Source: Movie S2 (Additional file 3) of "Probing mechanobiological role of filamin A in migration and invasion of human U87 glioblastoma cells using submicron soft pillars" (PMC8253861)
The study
The authors use siRNA to knock down filamin A (FLNa), a protein that cross-links actin filaments and links integrins to them, in human U87 glioma cells. They compare these with negative-control siRNA cells for traction force, rigidity sensing, shape, migration and invasion.

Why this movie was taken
It is the knockdown member of a pair (the other shows a control cell). An FLNa-knockdown cell is filmed live after attaching to the tops of elastic PDMS pillars (900 nm diameter, 2 µm high, 1.8 µm centre to centre, bending stiffness 24.2 nN/µm). The regular grid of dots is the pillar array; a pillar displaced from its grid position reports force, and pillars away from the cell serve as the zero-force reference. No fluorescent marker is mentioned for this movie; greyscale, single panel. 301 frames, printed clock 00:00 to 03:07 (min:sec), about 0.6 s per frame if evenly spaced. Scale bar 15 µm.

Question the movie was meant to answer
Do the pillars under and around the cell move over these minutes, where and in which direction, and does the cell's extent change?

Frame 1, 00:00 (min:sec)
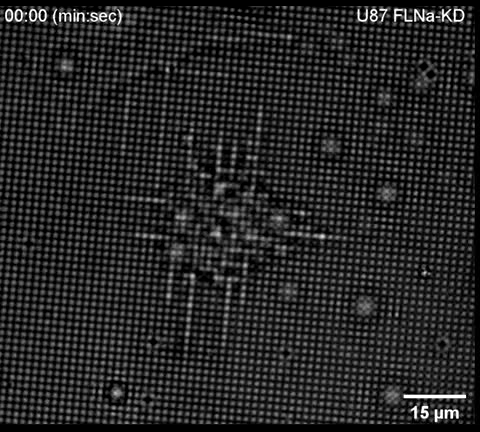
The system is a single U87 glioblastoma cell gripping a bed of elastic posts. In such cells, integrins bind the matrix coating on the pillar tops, talin and filamin A tie them to actin, and myosin II pulls that actin, usually toward the cell centre. Filamin A also cross-links actin filaments into a network that spreads load between adhesions. With filamin A knocked down, the question is how well the remaining linkers, such as talin, and the motors still deliver force. Each pillar acts as a spring: at 24.2 nN/µm, a 0.1 µm shift means about 2.4 nN.

The cell is already attached and looks compact, without an obvious long protrusion. It shows only indirectly, as a patch roughly 25–35 µm across where pillar images are uneven, blurred or dimmed, while the surrounding array stays regular. Its true margin is therefore uncertain. Bright lines leaving the patch follow the lattice rows and columns so exactly that they are probably light scattered by the array rather than filopodia. Dark gaps near the upper and lower edges could be pillars bent away from their sites, or pillars obscured by the cell body. One frame cannot separate these; movement over the coming minutes, measured against distant pillars, can.

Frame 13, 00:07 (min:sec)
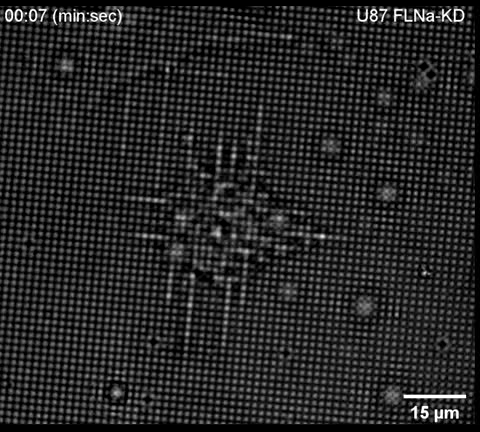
Over these seven seconds the cell holds its ground under steady tension: it neither spreads nor retracts detectably, and the posts beneath it already lean inward. Between about 8 and 15 µm from the cell centre, the post images sit on average about 0.15 µm closer to the centre than the distant lattice predicts, equivalent to nearly 4 nN per post. The offset vanishes beyond about 17 µm, where posts stand on their regular sites. Myosin pulling on integrin adhesions would bend the posts this way; light bent by the cell body could add to the offset.

Within the patch, the light pattern changes gradually. A bright cluster in the upper part fades, leaving a more ring-like outline, while a few spots in the lower half brighten. Organelles or cytoplasm moving above the posts could do this by refracting the transmitted light differently, so brightness alone is not evidence of force.

The inward lean does not change measurably here, as expected of a cell holding a load it built up earlier. The gap at the lower edge persists, so its cause remains open.

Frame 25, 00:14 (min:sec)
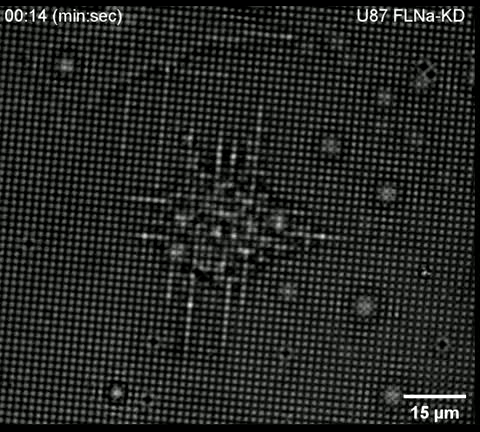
The cell keeps its footing without measurably spreading, retracting or changing its pull, while the optical pattern of its body continues to shift. The ring-like outline in its upper part weakens, and the dark spot beside the bright centre partly fills in over several seconds, mostly by about 00:10. At the right-hand side, the lower part of a diffuse bright patch strengthens. Organelles or cytoplasm moving above the posts could produce changes at this pace.

Posts beneath the margin stay inclined toward the cell centre by the same 0.15 µm or so, and posts outside remain in line with the distant lattice. The load is therefore being held rather than built up or released, which fits stable adhesions, but one knockdown cell cannot show what filamin A loss contributes.

The gap at the lower edge persists. Similar dark sites occur far from the cell, so an array defect should be added to the earlier explanations.

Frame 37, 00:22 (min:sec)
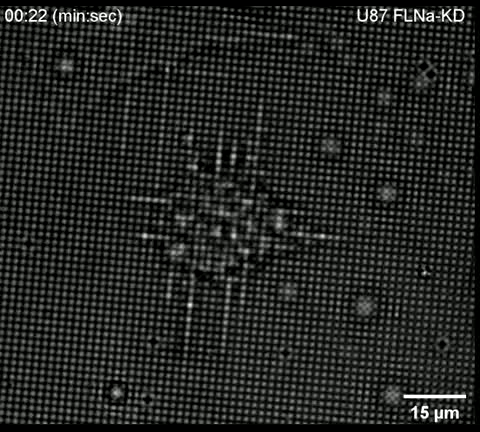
The cell stays anchored over these eight seconds without detectably spreading or retracting, while local changes at its upper and lower margins begin. Toward the upper left, the dark area beside the bright lattice lines deepens, and a single post next to it starts to brighten from about 00:20. The rise is gradual, so it probably comes from the cell. A thin edge or cytoplasm shifting over the post could redirect light this way, as could the start of a local pull.

At the lower gap, the bright post on its outer side dims steadily, while the gap itself stays dark. That weakly favours a cell contribution over a purely fixed array defect.

The posts under the margin keep their steady inward lean, and those outside match the distant lattice, so there is no sign of a coordinated contraction. The linkers and motors remaining after filamin A knockdown are probably holding steady attachments.

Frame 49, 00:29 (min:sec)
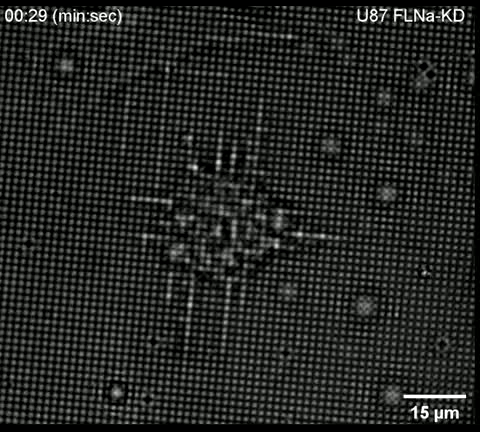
The cell remains anchored with no measurable change in extent, but its lower right margin and its interior are rearranging. At the lower right, one post brightens after about 00:25, and by 00:28 it and its neighbour appear about 0.4 µm closer together than the lattice spacing. If both bend equally, that is about 0.2 µm, or 5 nN, each. In other cells on identical pillars, neighbouring posts at the edge are pulled toward each other as the cell probes rigidity (PMC7672867). A small actomyosin unit between two adhesions could therefore be contracting here, although light concentrated between the two posts could mimic the approach.

Near the centre, a dark pocket deepens between two bright areas, probably as organelles or cytoplasm shift. The bright spot at the upper left strengthens gradually and persists. The lower gap partly fills in, further favouring a cell contribution over a fixed array defect alone.

Averaged around the margin, the inward lean of the posts does not change. The remaining linkers and myosin appear to hold a nearly constant overall load while one short stretch of edge becomes more active.

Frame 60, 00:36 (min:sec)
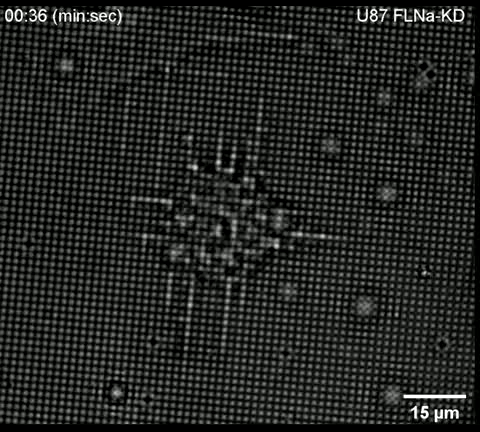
The cell is remodelling its upper margin while the rest of its footprint stays anchored. From about 00:32, bright spots emerge on the upper right side, and a dark site just outside them deepens. Soon after, a short bright bridge forms at the inner ends of the two bright lattice lines and strengthens through 00:35. This stepwise build-up over several seconds points to the cell rather than to a texture refresh alone.

A thin edge or cytoplasm shifting over the posts could redirect light this way, because the brightening posts stay close to their own sites. Local pulls by myosin through the remaining linkers are also possible. At the lower right, the post pair stays drawn together by about 0.4 µm, so the contraction-like state there has lasted at least seven seconds.

The dark pocket near the centre persists. The posts around the margin keep the same average inward lean, so there is no coordinated contraction and no clear spreading or retraction.

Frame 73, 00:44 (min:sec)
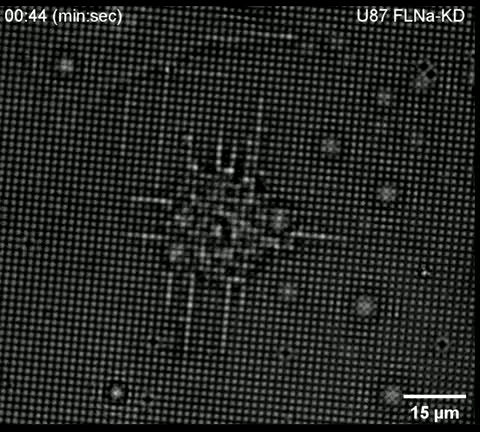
The cell keeps reorganizing its upper margin while its lower right edge begins to relax, all within an unchanged footprint. On the upper right side, dark sites outside the bright spots deepen or hold, and by 00:40 another dark pocket stands out beside the bright bridge. Both last to 00:44, so this is a sustained local change. A thin edge or cytoplasm moving over the posts could cause it, as could myosin bending several neighbouring posts through the remaining linkers.

At the lower right, the bright spot that arose after about 00:25 starts to dim after 00:40 but is still clear at 00:44. Over the same seconds, the drawn-together pair begins to separate, with the shortfall in spacing shrinking from about 0.45 to 0.35 µm. The two changes run together, as expected if one local pull is easing, though fading light between the posts could look the same. In other cells, mature adhesions usually turn over in minutes, so a contractile unit relaxing is more likely than an adhesion being lost.

The average inward lean of the margin posts is unchanged. The activity therefore appears local and unsynchronized, rather than a whole-cell contraction.

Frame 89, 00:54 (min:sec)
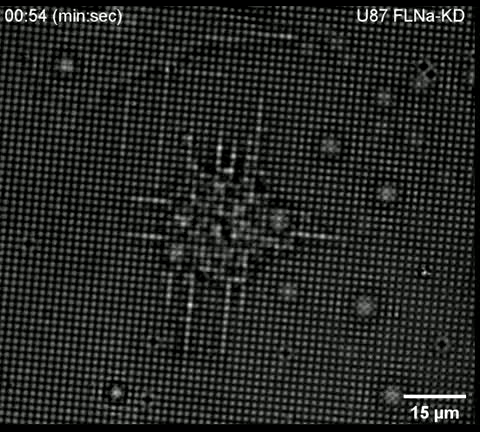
The cell is shifting its local activity from the upper margin to its lower margin while keeping the same footprint. The bright spots at the upper left and upper right, which had each lasted well over ten seconds, fade gradually, although the upper left one is still visible at 00:54. The dark site outside the upper right spots remains, so the two signals separate. A thin edge or cytoplasm redistributing over the posts fits that better than one inward-bent post. The bright bridge and its dark neighbours persist.

At the lower margin, toward the right, a short bright segment builds from about 00:42 and lasts to 00:54, so it is not just a texture refresh. Farther right, the post pair that had drawn together returns most of the way to its usual spacing by about 00:51, completing a cycle of roughly 25 seconds. A local pull that is made and then released would do this. The lower gap also darkens again, supporting a changing cell contribution there.

Across the margin, the posts keep the same average inward lean. The remaining linkers probably keep the cell anchored and loaded while small stretches of its edge rearrange.

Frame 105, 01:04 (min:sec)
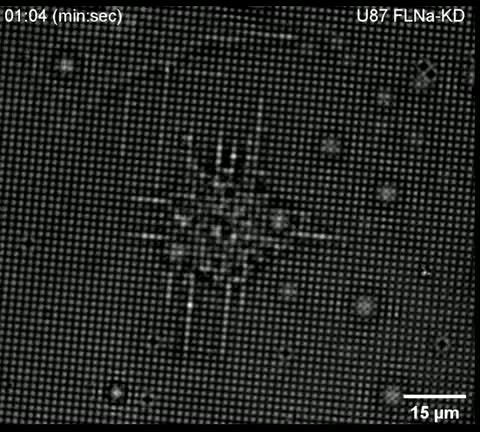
The cell's lower margin begins to quiet while its upper margin rearranges, again without a change in footprint. The bright segment that built up at the lower margin, toward the right, weakens only slowly and is still visible at 01:04; its inner part dims most. It lies on different posts from the earlier lower right spot, so activity is moving along that margin rather than pulsing at one place. A fluctuating edge, moving cytoplasm or separate small pulls could each do this.

The central dark pocket persists without widening, while a few posts to its right dim, probably as organelles or cytoplasm shift. At the upper margin, the bridge weakens while a spot just outside it, on the right-hand lattice line, brightens steadily. Both stay on their own posts, so this is not evidence of an outward push or a released pull.

The margin posts keep the same average inward lean, so the cell holds its load without a coordinated contraction.

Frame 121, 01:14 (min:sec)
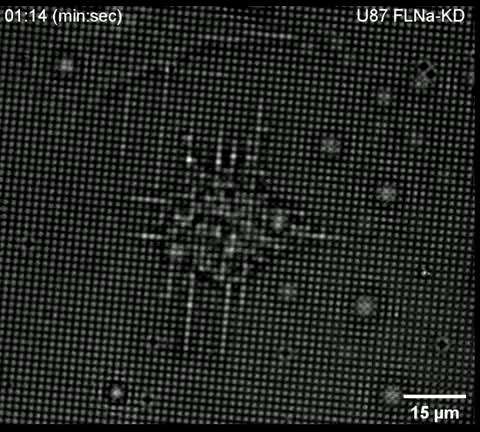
The cell is now active at its upper left margin, in its lower centre and near its right-hand tip, without measurably advancing, retracting or changing its overall grip. At the upper left, a single post brightens from about 01:08, most around 01:12, and stays bright to 01:14. It is a neighbour of the post that was bright earlier in this margin, one row farther out, and it brightens in place. A thin edge or cytoplasm refocusing light there would fit, and a small actomyosin pull cannot be excluded.

Near the right-hand tip, one post brightens clearly after 01:10 as a post just above it dims, so the edge there is starting to rearrange too. Inside the cell, the central dark pocket fills slightly while the area just below it brightens from about 01:12. Organelles or cytoplasm shifting over the posts would explain this. The upper bridge fades, and the spot on the right-hand line dims slightly.

The margin posts keep the same average inward lean. Recurring activity at neighbouring posts suggests an anchored, loaded cell with a restless edge.

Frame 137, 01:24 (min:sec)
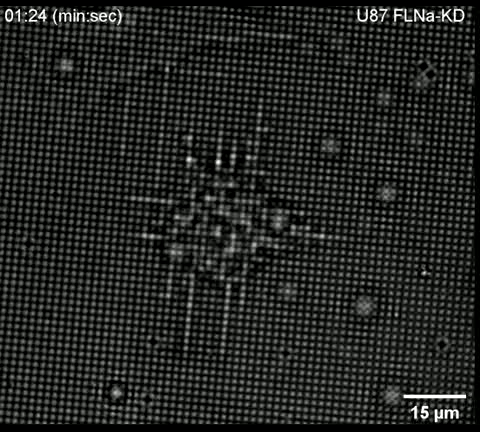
The cell stays anchored while activity builds at its lower right margin, its right-hand tip and its upper margin. On the lower right, a short bright segment emerges around 01:18–01:22 and lasts to 01:24. It again involves different posts from the earlier episodes on that side, so the active spot seems to move along the edge rather than repeat at one adhesion.

Near the right-hand tip, two neighbouring posts come gradually closer, to about 0.27 µm less than the lattice spacing by 01:24. At the upper left, the bright post and the one just inside it are also about 0.3 µm closer than normal. Small contractile units pulling pairs of adhesions together could do this, although light spreading between bright posts could imitate it.

At the upper margin, the inner end of the left central lattice line brightens, most clearly after about 01:18, while its right neighbour weakens; the upper left spot dims slightly. Within the body, separate spots brighten in the upper left and lower parts, probably as organelles or cytoplasm rearrange.

The average inward lean of the margin posts does not change, so these local events do not add up to a whole-cell contraction.

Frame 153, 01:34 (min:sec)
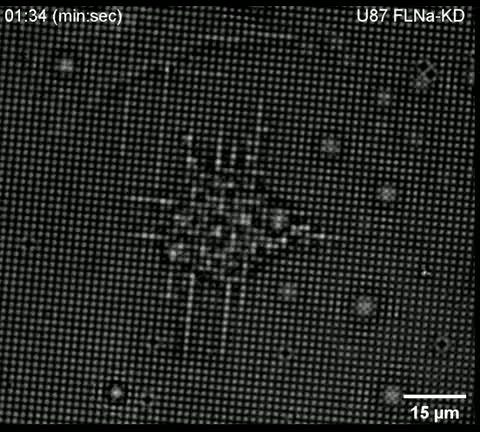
The cell's right-hand side is now its most active region, while its upper margin quiets and the footprint stays the same. The lower right brightening spreads from about 01:29, and by 01:34 it is a chain of bright spots from the body toward the right-hand tip. The chain steps across lattice rows instead of following one, so it probably traces a thin cell edge or ruffle more than light scattered along the array.

Near the tip, the neighbouring post pair has now drawn together by almost 0.4 µm. That would be about 5 nN per post if both bend, a contraction-like local pull at the same edge as the chain. Light redirected by a ruffle over the two posts remains an alternative.

The upper left spot and the inner end of the left central line fade, the latter mostly after 01:32, again in place. Along the lower left margin, a dark pocket deepens from about 01:28, while the body's lower centre dims, probably as cytoplasm or organelles redistribute.

The average inward lean of the margin posts is unchanged, so the edge is rearranging without a coordinated contraction or measurable advance.

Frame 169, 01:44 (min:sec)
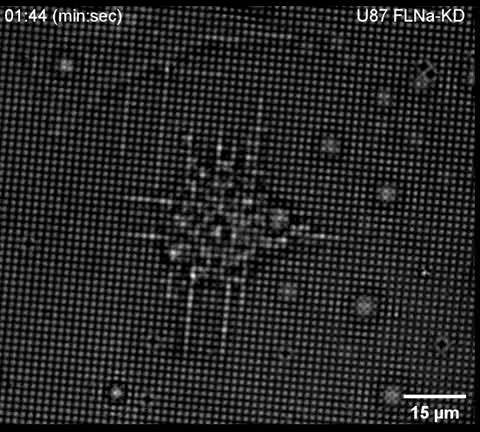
The cell is moving its activity back to its upper margin and to its lower left edge, while the right-hand side begins to calm and the footprint holds. At the upper margin, a short bright bridge appears between the two central lattice lines from about 01:36–01:40 and lasts to 01:44, enclosing a dark site on its outer side. It lies one post farther out than the bridge seen here between about 00:36 and 01:04, so the active zone has shifted slightly outward. A thin edge or cytoplasm advancing over that post probably explains it, although local actomyosin pulls could also contribute.

At the lower left, the dark pocket partly fills as the inner end of the lattice line brightens from about 01:36 onward. The right-hand chain dims along its inner part. Farther out along it, two neighbouring posts have drawn together by nearly 0.4 µm, and the pair near the tip remains close, so contraction-like pulls may persist where the chain is still bright. At the upper left, the earlier pair is moving back toward its normal spacing.

The margin posts keep the same average inward lean, without coordinated contraction.

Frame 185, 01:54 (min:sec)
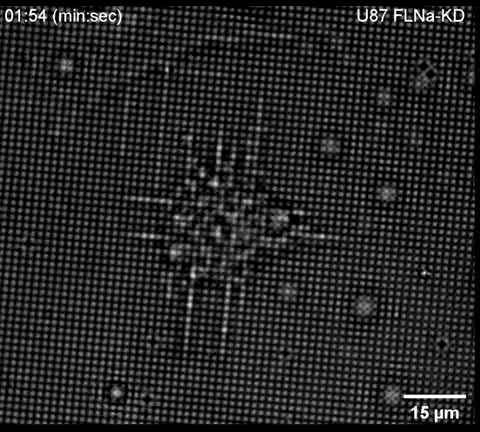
The cell is rearranging its right-hand tip and the area just inside its upper margin, while its footprint stays the same. At the tip, a post site that had already dimmed goes almost completely dark by about 01:52, and posts on its inner and outer sides brighten sharply after 01:47. No displaced image of the missing post appears between its neighbours, so shading by a thin edge, ruffle or cytoplasm fits better than a post bent out of its site. The older bright chain just below keeps fading, and the post pair there moves partly apart again, as if a local pull were easing.

Inside the upper margin, the bridge breaks up as a bright spot builds deeper in the body from about 01:50, and the left central lattice line brightens. The lower left spot only begins to fade.

These changes are not synchronized, and the margin posts keep the same average inward lean, so there is no whole-cell contraction.

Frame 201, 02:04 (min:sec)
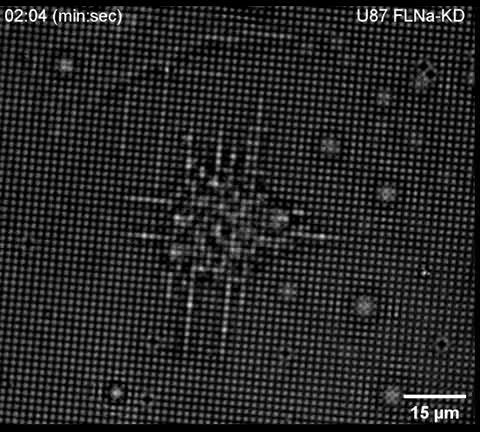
The cell is redistributing activity from its right-hand tip to its lower left margin and interior, while its footprint stays anchored. At the tip, the dark site recovers only slightly by 02:04, and the bright posts around it persist. A mobile thin edge or ruffle shading the post fits this well.

At the lower left, the bright inner end of the lattice line fades strongly. A short bright bridge forms just inside it from about 01:58, with a dark pocket below that becomes clearer by 02:02–02:04. This resembles the bridge-and-pocket pattern at the upper margin, so both margins probably rearrange cytoplasm or a thin edge over the posts. The spot beside the central pocket brightens, probably as organelles shift.

At the upper left, two neighbouring posts start to draw together at the very end, so another local pull may be beginning there. The margin posts keep the same average inward lean, showing no coordinated contraction.

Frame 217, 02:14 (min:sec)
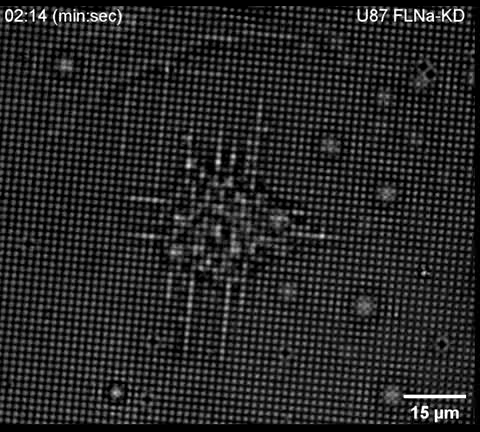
The cell is shifting activity back to its upper margin while its lower left bridge and right-hand tip quiet, all within the same footprint. At the upper left, a post brightens by about 02:07 and persists. It sits just inside the post that was bright around 01:14, and by 02:09 the two appear about 0.5 µm closer together than the lattice spacing. Shared equally, that is about 0.25 µm, or 6 nN, per post, as expected of a small contractile unit pulling neighbouring adhesions together. Light spreading between the two bright posts may account for part of it.

The inner end of the left central lattice line brightens from about 02:06, beside dark pockets just inside it. This post has brightened and faded twice before, around 00:30 and 01:24, so its recurrence is real, though it stays in place and need not report force.

The lower left bridge weakens from about 02:10. The bright patch inside the right-hand tip dims, while the dark site beside it recovers a little. A spot near the cell centre strengthens, probably as cytoplasm or organelles redistribute.

Around the whole margin, the average inward lean of the posts stays the same.

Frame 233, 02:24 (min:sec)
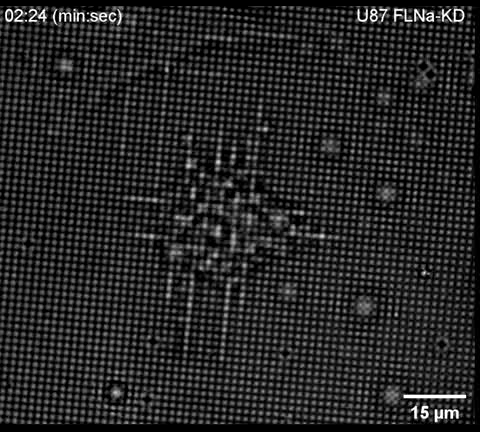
The cell is rearranging the right side of its upper margin and its lower left interior without measurably spreading, retracting or changing its overall grip. At the upper right, a dark pocket deepens from about 02:18 and persists, at a post that also darkened between about 00:40 and 01:00. Farther out, beside a bright lattice column, a single spot strengthens gradually over the same seconds. It stays in place and lies well beyond the body, so it more likely reports light redirected along the array than an advancing edge. A thin margin or cytoplasm shifting again over the same post probably explains the pocket.

At the upper left, the neighbouring post pair remains drawn together by almost 0.5 µm, so that contraction-like state has now lasted more than ten seconds. Near the right-hand tip, another pair starts to close again at the end. Along the upper margin, the right central lattice line dims slightly while its left neighbour stays bright. The lower left patch becomes more diffuse, mostly after 02:20, probably as cytoplasm or organelles redistribute.

The average inward lean of the margin posts is unchanged. Local activity therefore continues without a coordinated contraction.

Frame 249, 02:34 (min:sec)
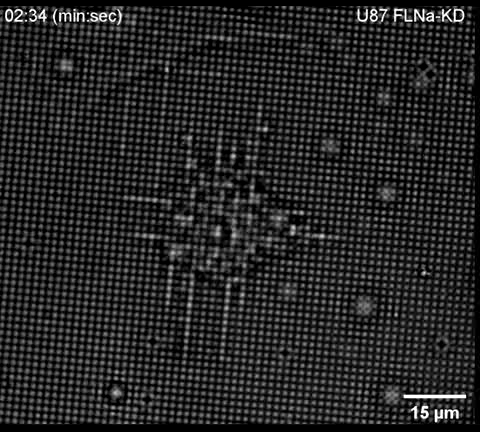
The cell is most active along its right-hand side while its upper left and lower interior quiet, within an unchanged footprint. At the upper right, the pocket noted at 02:24 stays fully dark, so it has now lasted more than ten seconds. At the right-hand tip, the dark site deepens slowly again, and two posts just below it brighten together from about 02:25.

Those two posts also draw together, to about 0.4 µm less than the lattice spacing by 02:28. The same pair had closed by this much around 01:28–01:39 and reopened by 02:13. A small actomyosin unit that pulls, lets go and pulls again between the same two adhesions would explain the repeat. A ruffle returning to the same place and spreading light between the posts could also do so.

At the upper left, the other pair begins to separate as its bright spot fades. The lower interior becomes more diffuse, probably as organelles or cytoplasm redistribute.

The average inward lean of the margin posts does not change, so these opposite local trends do not signal a coordinated contraction.

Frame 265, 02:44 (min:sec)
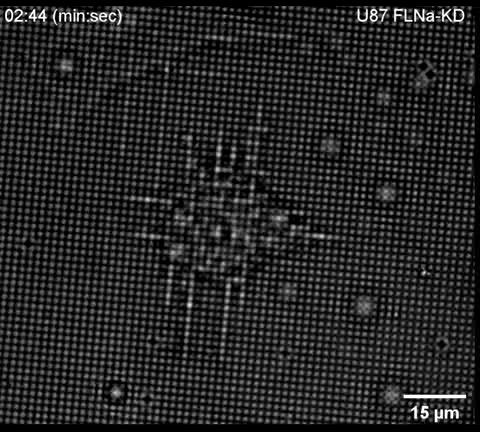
The cell is rebuilding a bridge-and-pocket pattern at its upper margin while the pull-like pattern at its right-hand tip eases, still without spreading or retracting. The inner end of the left central lattice line brightens from about 02:37, and by 02:42–02:43 a short bright bridge with a dark area just inside it has formed. It lies in the same row as the bridge of about 00:36, one post farther in than that of 01:44, so a thin edge or cytoplasm probably moves back and forth here over neighbouring posts.

At the right-hand tip the dark site deepens, but the two bright posts just below it begin to fade from about 02:39 and move apart, recovering about half of their approach by 02:44. Brightness and spacing again change together, as expected when a local pull is released, or when light between the posts fades. The upper right pocket stays dark until about 02:43 and then begins to recover. The central pocket also narrows, probably as organelles shift.

The margin posts keep their average inward lean, showing no coordinated contraction.

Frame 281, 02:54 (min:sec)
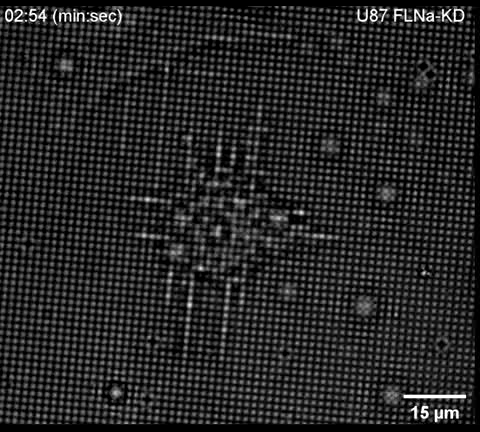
The cell is reworking its right-hand tip and lower left edge while its footprint stays anchored. At the tip, the dark site stays almost fully dark. A bright spot emerges on its outer upper side from about 02:47 and strengthens through 02:53, and that post appears to shift inward, toward its neighbour in the same row, by roughly 0.15–0.2 µm in spacing. Meanwhile the older pair below the dark site returns close to its normal spacing. The pull-like activity, or the ruffle that imitates it, has thus passed from one side of the dark site to the other.

At the lower left edge, a spot brightens from about 02:47 and the pocket just below it stays dark to 02:54, again in place. A local inward actomyosin pull could look like this, as could shifting cytoplasm. The upper bridge weakens slightly, and brightness to the right of the central pocket fades as a spot builds in the upper interior, probably as organelles move.

The average inward lean of the margin posts is unchanged, so these opposite-side changes do not form a coordinated contraction.

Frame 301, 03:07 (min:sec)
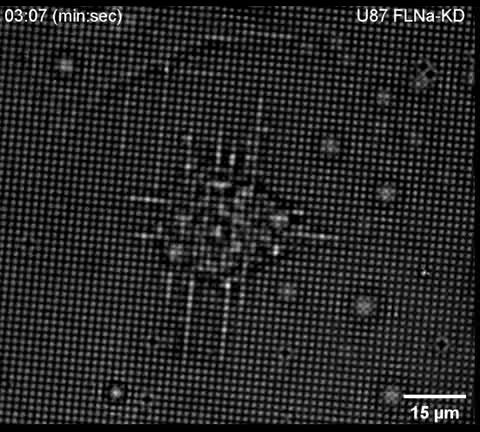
The cell ends the recording as it began, anchored within the same footprint, while activity passes from its lower left edge to its upper interior and lower right margin. At the lower left, the bright spot fades gradually after 02:59 and the pocket below it partly refills by 03:05. The earlier upper bridge fades, while a new bright row forms about two posts deeper from around 03:00. On the lower right, two neighbouring posts brighten from about 03:00, and by the last seconds they appear about 0.2–0.4 µm closer together than the lattice spacing. The edge there may be pulling on a fresh pair of adhesions, although redirected light could mimic the approach. The inner end of a lower lattice line also brightens at the very end.

At the tip, the outer spot dims while the dark site persists, which fits shading better than an outward-bent post.

Across three minutes, the posts 8–15 µm from the centre keep an average inward lean of about 0.15 µm, nearly 4 nN each, constant to about 0.01 µm. The remaining linkers, such as talin, appear to sustain a steady traction while short stretches of edge pull and let go locally. Without a set of matched control cells, filamin A's contribution stays unresolved.

